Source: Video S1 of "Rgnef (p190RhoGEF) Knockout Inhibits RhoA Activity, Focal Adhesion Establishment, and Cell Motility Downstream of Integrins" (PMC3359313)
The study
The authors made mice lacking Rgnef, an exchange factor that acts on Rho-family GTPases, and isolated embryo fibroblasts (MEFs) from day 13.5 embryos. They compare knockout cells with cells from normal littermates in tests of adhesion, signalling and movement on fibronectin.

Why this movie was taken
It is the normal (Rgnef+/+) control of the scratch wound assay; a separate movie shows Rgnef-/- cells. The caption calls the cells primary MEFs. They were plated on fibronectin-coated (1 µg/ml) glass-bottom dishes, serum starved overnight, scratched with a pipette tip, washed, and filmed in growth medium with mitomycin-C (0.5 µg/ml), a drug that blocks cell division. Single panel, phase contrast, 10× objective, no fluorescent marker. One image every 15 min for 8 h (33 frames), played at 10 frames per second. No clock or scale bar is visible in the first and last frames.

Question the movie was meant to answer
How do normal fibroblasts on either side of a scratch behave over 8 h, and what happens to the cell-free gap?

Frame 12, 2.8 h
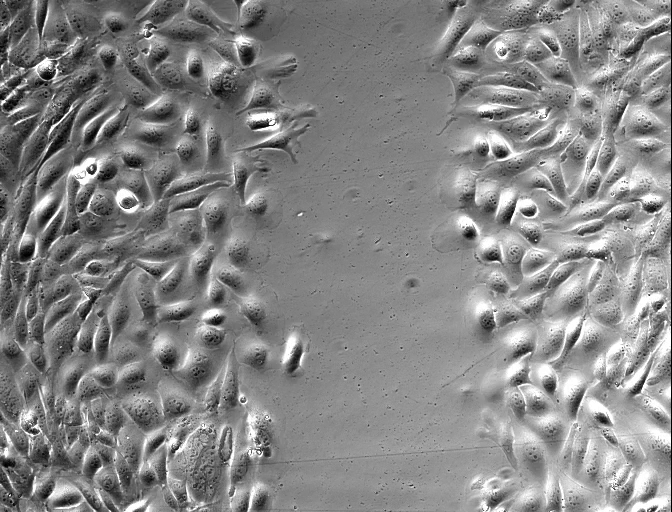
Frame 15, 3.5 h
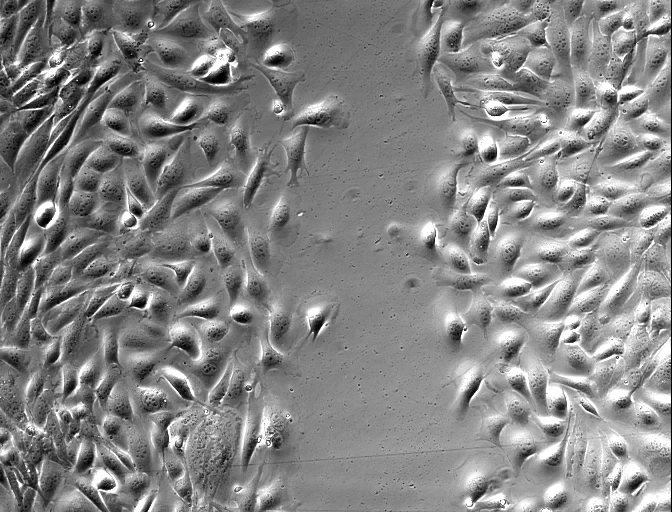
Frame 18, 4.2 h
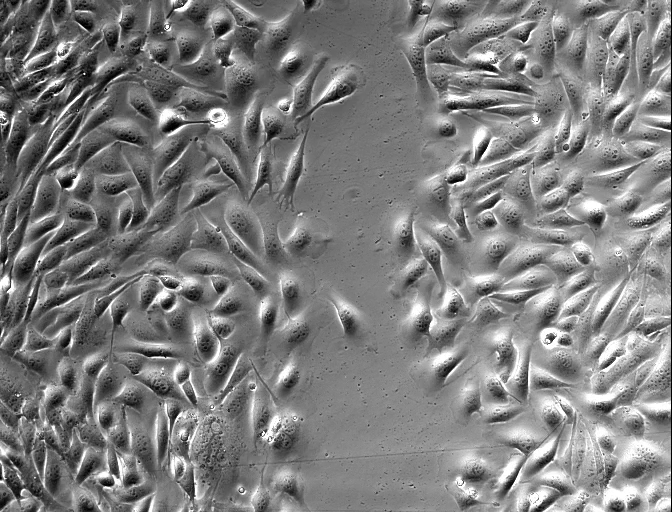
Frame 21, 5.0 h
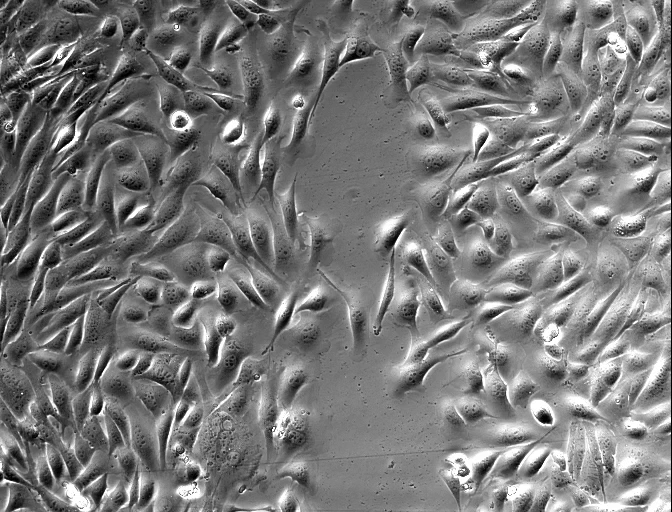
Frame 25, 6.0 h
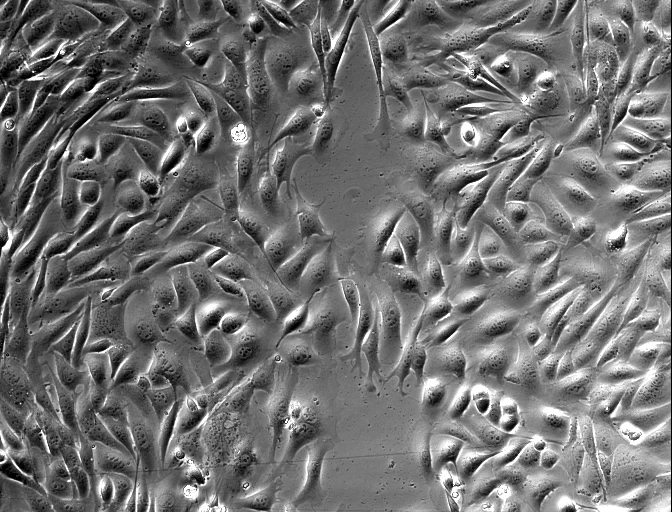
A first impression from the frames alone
Cells turn lengthwise along the gap, some before touching the opposite sheet. Seen: the fork-tipped upper-left cell points along the edge by 3.5-4.2 h, and the detached leader points along the wound by 5.0 h, with open substrate still visible between it and the right sheet. After the middle meeting (5.5-6.0 h) more cells become slender and lie lengthwise. Established: contact inhibition of locomotion can redirect protrusion after collision. Inference: the early turns need another or additional cue, such as matrix left in the scratch track, contact with same-side neighbours, very thin unseen contacts, or intrinsic heading drift. This weakens a purely cross-gap contact explanation.

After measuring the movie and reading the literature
A few edge cells turn lengthwise before meeting
A few fibroblasts at a scratch edge swing round to lie along the gap before they meet the far side; the three we followed were touching cells of their own side, but nearly all edge cells do, and only one was touched at its front, so the cause stays open.

The test that would tie these turns to neighbour contact came out uninformative. At 4.0 h, before the sides meet, about 5 of 23 outermost cells are clearly lengthwise, but nearly all touch a cell of their own side (by eye). Contact does not pick out the turners. Whether touch came before turn cannot be tested at 15 min sampling.

What is seen: when fibroblasts close a scratch, a few edge cells swing round to lie along the gap. We followed three, two normal and one knockout. All three touched their own side when they turned; only one was touched at its front.

That one is the fork-tipped cell. At 2.5 h its prongs point into the gap. At 3.0 h the upper prong meets the same-side cell above it. Over the next hour the lower prongs lead and the upper arm becomes a tail ending on that neighbour. The far sheet is over 100 px away, so cross-gap contact is not the cause. A downward prong existed before the touch, which weakens the contact reading.

The detached leader lay near the wound axis at times, yet its centre moved into the gap, not along it. Its protrusion swung right at 3.75 h and down-right at 4.0 h with contact only behind. A right-sheet cell abutted it by 4.75 h, earlier than the first reader thought. The knockout leader also turned with roughly 50 px open ahead and contact behind.

Across the margin, alignment before meeting is slight: the left front rises from -0.01 to 0.14, about two standard errors; the right front does not rise. After the meeting the right front goes from 0.03 to 0.31 between 5.0 and 5.5 h. That follows the meeting in time, but the gap splits and curves the measured band, and the middle cluster had already begun to score lengthwise one frame before contact.

Strong lengthwise grooves are excluded; faint ones and fibronectin stripes are not.

So the first reader is right that some turns precede cross-gap contact, wrong about the leader at 5.0 h, and no special cue is shown. Contact with neighbours and ordinary heading drift both fit. The source paper measures closure only (Figs 3, 7, S1, S2). The nearest paper opened, a review of contact inhibition of locomotion, covers repolarisation on contact and the restraint of neighbours at a free edge. What remains new is a description of three cells, with cause untested.

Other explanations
A. Heading drift with new side protrusions, no external cue, about 0.25 as main cause. For: the leader's protrusion swung several ways; only about 5 of 23 margin cells are lengthwise at f17; margin Q is near zero. Against: weak account of the fork cell's prong-to-tail switch.
B. Matrix or grooves in the scratch track, about 0.07. Visible lines run across or obliquely; texture peaks at 100° (0 = lengthwise), lengthwise value 0.62 of median. Added grooves give 0.68 (0.5 grey level), 0.84 (1), 1.34 (2), 3.57 (4, then the peak): grooves of 1-2 levels or less would not become the peak. Fibronectin was not imaged, so stripes are untested.
C. Thin unseen cross-gap contact: present for the normal leader at f20; about 0.03 for the fork cell and the early knockout turn.
D. Passive alignment of elongated cells with a free boundary, about 0.15. For: left Q rise of about 2 SE. Against: right front does not rise before meeting; knockout not clear.
E. Drift or display artefact: not for the individual turns. Oblique shading may bias Q.

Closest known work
Nearest: PMC2927909 (opened, passages), review of contact inhibition of locomotion: fibroblasts repolarise on contact, and contact restricts where free-edge cells protrude. Differs: no lengthwise turning in a scratch in the passages read. Left as new: only the descriptive detail that 3 followed cells turned lengthwise with same-side contact visible.
PMC3773336 (opened): neural crest cells on lines; recounts fibroblasts halting or dispersing where two explants meet. Differs: cell type, geometry.
PMC3620528 (opened): MEF wound assay, net translocation parallel to the wound close to zero. Differs: average movement, not cell axis; agrees with our leader moving into the gap.
PMC9794538 (opened): 3T3 scratch, structure-tensor orientation at 24 h; controls isotropic. Differs: one time, no contact analysis.
PMC8478414 (abstract only): embryonic rat fibroblasts align radially at pattern boundaries; opposite geometry.

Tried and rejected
Claim withdrawn at the final check: that same-side contact explains the early turns; the f17 census shows contact is too common to discriminate. That census is by eye, unblinded, one frame, one movie, and was not repeated for the knockout. Orientation runs in checks were contaminated by interior holes and image borders; replaced by a check, overlay checked in a check. Leader segmentation at f21 was a 129 px fragment, not used. Local-deviation maps do not resolve the thinnest lamellae; contacts were judged by eye. No pixel size used: the Fig. 3 bar is labelled '100 mm' and was not calibrated. Searches in checks found no direct match. Not possible here: ordering touch and turn below 15 min, imaging fibronectin, barrier-removal gap.

